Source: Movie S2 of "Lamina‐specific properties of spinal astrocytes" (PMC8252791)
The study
The authors compare astrocytes in laminae 1, 2 and 3 of the upper dorsal horn of adult mice, looking at their density, protein expression, membrane properties, gap junction coupling and calcium signals.

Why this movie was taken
It belongs to the real-time gap junction coupling experiments. In an acute transverse slice of lumbar spinal cord at room temperature, one astrocyte is patched in whole-cell mode with a pipette containing the small red fluorescent dye sulforhodamine B (SRB, 0.1 mg/ml). Multiphoton imaging (820 nm excitation) in a single optical plane follows the dye; colour shows SRB fluorescence intensity, apparently from dark blue (low) through green and yellow to white (high). The clock runs from -30 s to 542 s; t = 0 is when whole-cell configuration is established. The methods give 1 image per second, but many frames in this file are repeats. Scale bar 10 µm. The lamina of the patched cell and the mouse line are not stated for this movie.

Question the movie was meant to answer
Where does SRB fluorescence appear before and after whole-cell access, and how does it change over time?

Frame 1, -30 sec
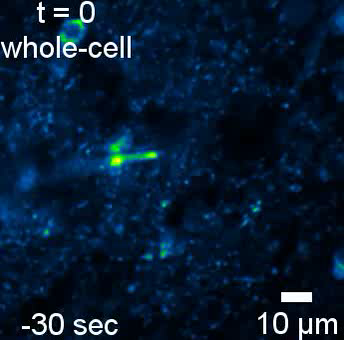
Astrocytes in the upper dorsal horn tile the neuropil with fine processes, and where neighbours touch, gap junctions (in astrocytes generally, mainly connexin 43 and 30) join their cytoplasms into a network. Through these channels ions and small molecules pass from cell to cell, which helps to disperse potassium released by active neurons and to share metabolites. SRB is small enough to cross such channels, so loading one astrocyte tests how freely its cytoplasm connects with its neighbours'.

Thirty seconds before whole-cell access, the membrane patch under the pipette should still separate the dye from the cytoplasm. The strongest signal fits this: a narrow, straight streak about 13 µm long, with a fainter shaft trailing behind it, is probably SRB inside the pipette tip, while no filled soma or branching arbor stands out around it. The small patch beside the streak could be dye leaked during the approach or a structure already fluorescent.

The surrounding tissue shows only weak puncta and a distant ring about 8 µm across, probably a cell body or small vessel in cross-section. Since access has not occurred, these cannot report coupling; autofluorescence or uptake of leaked SRB could explain them. Dark gaps probably mark neuronal somata, vessels or axon bundles that exclude dye.

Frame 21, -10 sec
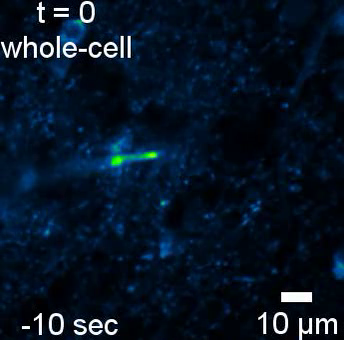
The astrocyte network is still closed to the pipette dye: no soma or branching arbor fills with SRB around the tip, and no new cell lights up, as expected if the membrane patch is intact 10 s before access.

What changes is a gradual loss of signal already in the tissue. The ring-shaped profile, many puncta and the patch beside the pipette all fade while keeping their places and outlines, so a focus shift is a poor explanation. These structures probably hold a small, fixed pool of fluorophore that repeated scanning bleaches; washout of leaked SRB could contribute. The streak dims much less, consistent with dye in the pipette being replenished from the solution behind it.

The fading patch beside the tip argues against a strong continuing leak there. This declining baseline means a later rise in a cell body would have to come from newly arriving dye.

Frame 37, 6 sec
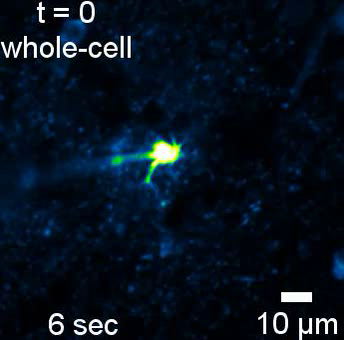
The patched astrocyte has now opened to the pipette, and SRB is moving into its cytoplasm. The membrane patch ruptures between -1 and 0 s: dye swells out from the tip at 0 s, and by 1 s it outlines a soma about 9 µm across, brightest beside the tip, which confirms that the streak was dye in the pipette. The sharp cell outline argues against dye spilling outside.

By 3 s the soma is brighter throughout, and by 6 s much of it is at the top of the display scale. One main process is already faintly marked along about 7 µm at 1 s and then brightens along its whole length, so diffusion over this distance takes no more than about a second. The slower brightening that follows therefore probably reflects the narrow tip limiting delivery while processes draw dye away. Short, fine branches emerge on the side away from the pipette.

No neighbouring soma gains signal. The patch beside the pipette keeps fading, so it shows no sign of receiving dye from this cell. Gap junction transfer is not yet detectable in this plane.

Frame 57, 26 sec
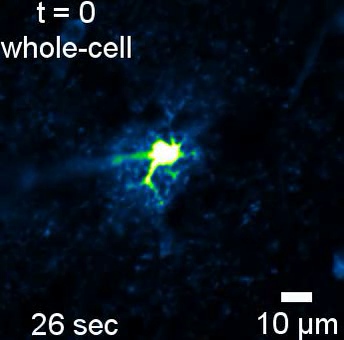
The patched astrocyte is now filling its arbor, with SRB diffusing from the loaded soma into progressively finer branches. The main process brightens first along its shaft. By 16 s it has a clear branch point about 10 µm from the soma, and by 26 s dye marks a thin branch ending about 16 µm away and a fainter side branch. Fine branches between it and the far side of the soma rise more gradually, and a forked process on another side emerges from about 16 s.

Free diffusion over this distance would take only a second or so. The slower filling probably reflects limited pipette delivery and the many thin side branches that take up dye along the way.

A speckled haze also grows around the soma, probably fine leaflets too thin to resolve, although out-of-focus processes may contribute. A nearby dark zone stays unfilled, which argues against dye spreading freely outside the cell. No second soma fills. The forked process has no clear in-plane link to the soma, so its owner is uncertain, and coupling remains unproven.

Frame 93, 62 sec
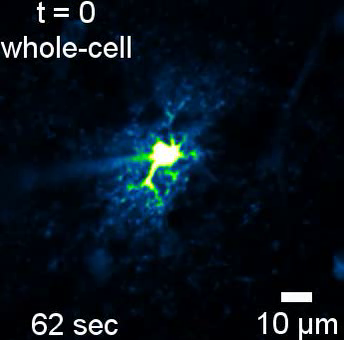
The patched astrocyte is now probably passing SRB into the surrounding network. A rounded profile about 7 µm across, the size of a glial soma, emerges from a dark area about 41 µm away, faint from about 40 s and clearer through 62 s. Because older signals in the tissue, including the ring, keep fading, this rise needs newly arriving dye. Gap junction transfer fits best, with junctions and thin processes in series explaining the lag. No continuous route is visible in this plane, so uptake of leaked dye is not excluded, but sharp dark gaps near the patched cell argue against it. In rat hippocampal slices, astrocytes did not take up SRB from outside, and a gap junction blocker stopped its spread between them (PMC9775384).

On another side, a faint patch about 35 µm away starts to gain signal at nearly the same time, between about 40 and 50 s. A thin, straight line that was present before access leads to it: its outer part keeps fading like other old signals, while the part nearest the patch gains. This could be a second coupled cell or perivascular processes.

The patched cell's side branches and leaflet haze brighten too. The forked process rises with them, making it more likely to be this cell's. The pipette streak dims and shortens, probably through bleaching or slight tip movement, yet the soma stays saturated.

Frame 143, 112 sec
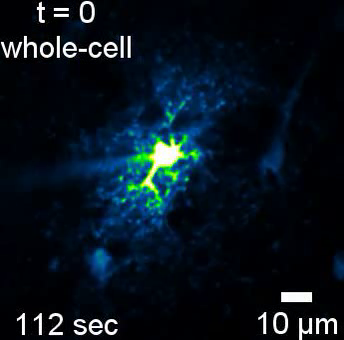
At least two neighbouring cells are now accumulating SRB, so gap junction coupling has become the best explanation for its spread. The soma about 41 µm away brightens steadily and by 112 s shows a tapering extension from its far side. The faint patch on the other side, about 35 µm away, resolves into a wedge-shaped cell body with short prongs and a long process. SRB fills this process for about 20 µm from the body, running into the straight line present before access, whose outer part is still fading. This favours a second coupled glial cell, probably an astrocyte, with its process following an older structure such as a vessel or fibre.

Both cells remain far dimmer than the patched soma, as expected if junctions and thin processes restrict each transfer. The leaflet haze also brightens and extends toward the first cell, perhaps where the two territories meet, but no junction is resolved. A round dark profile beside the arbor, probably a neuronal soma, still excludes dye. The older signal at the field's edge keeps fading, so the rises are selective. Saturation hides any change in the patched soma.

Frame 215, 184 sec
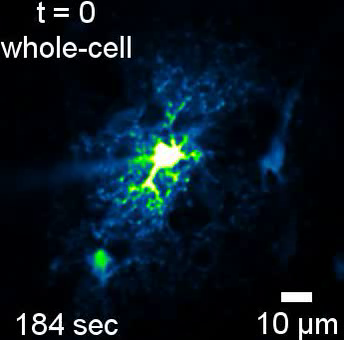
The first coupled neighbour is still accumulating SRB while the patched astrocyte's resolved branches have nearly stopped brightening. The donor's arbor therefore seems close to a steady supply, leaving junctional transfer and the thin processes on either side as the likely bottleneck. The neighbour's soma brightens steadily from 112 to 184 s, until its core matches the donor's finer branches, and a thin curved process from its base becomes clearer over about 15 µm.

The second cell gains dye more slowly but at a constant pace, and its body and short prongs stand out better. It may share fewer open junctions with the donor, lie along a longer route, or sit partly out of plane. Its long process also brightens out to roughly 25 µm. The line beyond that end has almost vanished, which fits bleaching of the signal it held before access. A faint strip appears beyond the cell's opposite side from about 140 s, which keeps a vessel-associated glial cell plausible.

A smooth, faint patch about 18 µm from the donor soma also becomes distinct, and a weaker one emerges about 21 µm away on the other side, beside a dark profile. Either could be another coupled cell or an endfoot. The round dark profiles become better outlined as surrounding leaflets fill, consistent with neurons that exclude SRB.

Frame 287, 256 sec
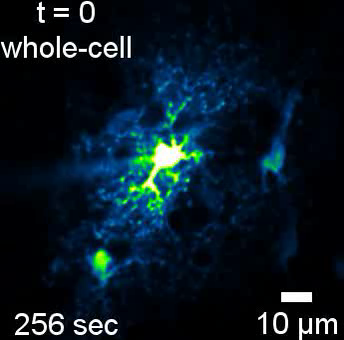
The coupled network keeps drawing SRB from a donor that is already close to steady supply: the patched cell's branches barely change between 184 and 256 s, while both neighbours gain dye. The first neighbour's soma rises more slowly than before, its core now brighter than many of the donor's fine branches. Dye also strengthens in the extension at its base and in the thin process leading away from it, consistent with this cell filling its own arbor.

The second cell shows no such slowing. Its body brightens at much the same rate as in the two previous intervals, as expected if a more restrictive route feeds it from a steady source. Its long process brightens along the dye-filled length only; the older line beyond it does not return. The strip roughly 30 µm beyond its other side about doubles in brightness. Coupled endfeet along a vessel could explain this arrangement, but no vessel wall is resolved.

The smooth patch near the donor and the weaker one beside the dark profile also gain dye while the donor's branches hold steady, favouring compartments behind a junction or narrow neck. The round dark profiles remain unfilled.

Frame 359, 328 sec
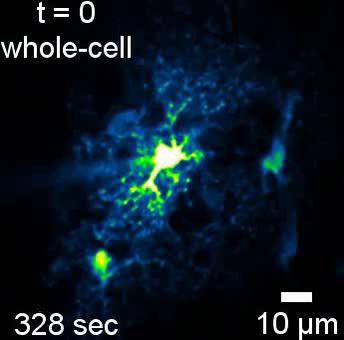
The first coupled neighbour is still gaining SRB while the patched astrocyte's branches hold steady or dim slightly. Its soma core rises gradually from 256 to 328 s and is now comparable to some of the donor's brighter secondary branches, although still well below the donor soma. Continued one-way gain suggests that the dye gradient across the junctional route has not yet levelled out; bleaching of either cell could mask part of the exchange.

The second cell's rise has slowed to a little over half its earlier rate, but its body still brightens clearly. Entry through its route therefore still exceeds onward spread and bleaching, by a shrinking margin.

The dimmest compartments keep filling too. The smooth patch near the donor brightens by about a quarter, the strip beyond the second cell by about half, and the fainter patch about 21 µm from the donor soma, beside a dark profile, by about a fifth. These could be out-of-focus coupled somata or endfeet. No further distinct soma fills, and the dark profiles still exclude dye.

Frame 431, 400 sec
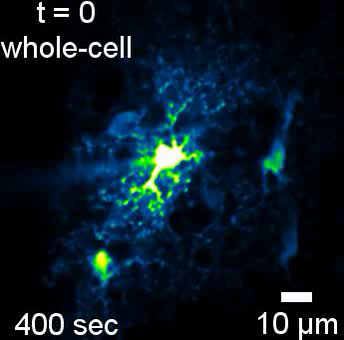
The bright coupled cells are now close to a steady level of SRB, while dimmer compartments still gain. The first neighbour's soma core hardly changes between 328 and 400 s, so its long rise has levelled off. Since the donor soma is still far brighter, this is not equal sharing of dye. Entry through junctions is probably balanced by onward spread into this cell's own processes and partners, plus bleaching. Its basal extension brightens a little further and its thin curved process holds its signal, which fits dye moving outward from the soma.

The second cell's body fills a little more, at a pace that is still falling, and the strip beyond it becomes a clearer profile about 18 µm long. The smooth patch near the donor and the fainter one beside the dark profile also keep gaining by about a tenth each. Because the donor's branches hold steady and the tissue stays in register, these gains point to slow delivery to weakly connected cells or endfeet rather than drift. No new soma appears, and the dark profiles still exclude dye.

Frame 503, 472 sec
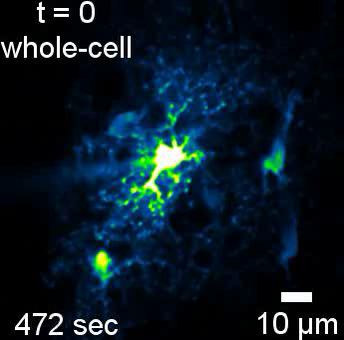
The main coupled cells are holding a near-steady SRB distribution. The patched astrocyte's resolved branches and both neighbours' cell bodies barely change between 400 and 472 s, while the donor soma stays saturated and far brighter than either. A plateau with this gradient still in place suggests that continued entry through the junctional route is offset by onward spread and bleaching; it does not mean that transfer has stopped.

The first neighbour's thin curved process also holds steady, continuous from its base for about 20 µm, so this cell's resolved arbor has levelled off along with its soma.

The exceptions are the dim compartments. The smooth patch near the donor brightens by a further tenth or so, and the strip and the fainter patch beside the dark profile gain similarly. Since neighbouring donor branches stay level, these rises fit slow filling behind a restrictive route. No new soma fills, and the round profiles still exclude dye, so spread remains selective at this late stage.

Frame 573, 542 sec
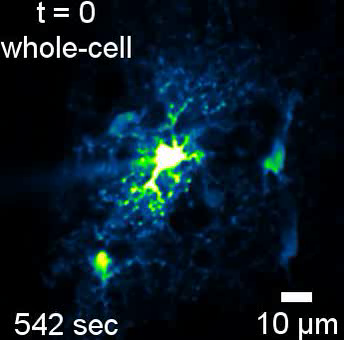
The bright cells of the coupled network stay close to steady state nine minutes after access: the donor's resolved branches and both neighbours' cell bodies change little between 472 and 542 s, with the donor soma still saturated. The smooth patch about 18 µm from the donor is still gaining by about a tenth per interval, so dye is still moving in the network. The fainter one beside the dark profile gains only slightly and looks like a rounded outline about 6 µm across. A coupled soma slightly out of plane is possible there.

Across the movie, SRB fills no cell before access, enters the donor soma within about a second, occupies its arbor over tens of seconds and reaches distinct neighbours from about 40 s. That order, with dark profiles unfilled throughout, supports gap junction transfer between glia, although no junction is resolved and no blocker is tested here. Two clear neighbours are a minimum, since one plane misses cells above and below.

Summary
Astrocytes share small molecules through gap junctions, so SRB loaded into one cell can report which neighbours connect with its cytoplasm. Before access, no cell fills; weak signals already in the tissue fade, probably through bleaching. The membrane patch ruptures between -1 and 0 s, and dye enters the donor soma, much of which saturates the display by 6 s. By 26 s SRB marks branches about 16 µm away, then a widening haze of probable leaflets.

A neighbouring soma about 41 µm away emerges from about 40 s, and a second cell about 35 µm away starts within about 10 s of it and is clear by 112 s. The donor's resolved branches nearly level off by about 184 s, while the neighbours gain dye for longer, plateauing between about 330 and 400 s at far lower signal than the donor. Junctions and thin processes in series probably limit transfer, with onward spread and bleaching offsetting entry. Round dark profiles, probably neurons, stay unfilled through 542 s.

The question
The movie clearly shows the sequence in this plane. At -30 s, SRB is mainly in the pipette tip, with weak signals elsewhere that cannot report coupling. After access, it appears in the donor soma (0 to 6 s), its arbor (faintly from 1 s, widely by 26 s), then separate cells (from about 40 to 50 s). The 184 and 328 s frames show the neighbours still rising; by 542 s their cell bodies are near-steady and only dim compartments still gain.

It only partly answers how dye spreads. Delayed, selective filling supports gap junctions, but no junction is resolved and no blocker is used. In rat hippocampal slices, astrocytes did not take up SRB from outside and carbenoxolone blocked its spread (PMC9775384), which makes uptake of leaked dye less likely here. Saturation hides later donor changes, and one plane undercounts coupled cells.

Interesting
1. Distance does not predict filling: both neighbours start at nearly the same time, but the nearer one fills more slowly, reaching half its final display level at about 190 s against 150 s, and ends much dimmer. Junction number, route length or cell volume could differ, although focus could contribute. Moderately sure. Volumetric imaging with connexin 43 and 30 staining, plus a blocker, would test this.

2. The second cell's long process runs along a straight line that was visible before access, and a strip about 30 µm beyond its other side fills from about 140 s. The three make a gently bent path. They could be a perivascular glial cell and endfeet, giving dye a route along a vessel. Low confidence: the older line only fades, and no wall is seen. Plasma-dye filling or aquaporin-4 staining would test it.

3. A smooth patch about 18 µm from the donor gains signal through 542 s without a plateau, long after the donor's branches level off. It could be an endfoot or a weakly coupled glial soma, perhaps an oligodendrocyte. The gain is fairly certain, since neighbouring branches stay level, but its identity is not. A z-stack with cell-type markers and repeats with a blocker would help.

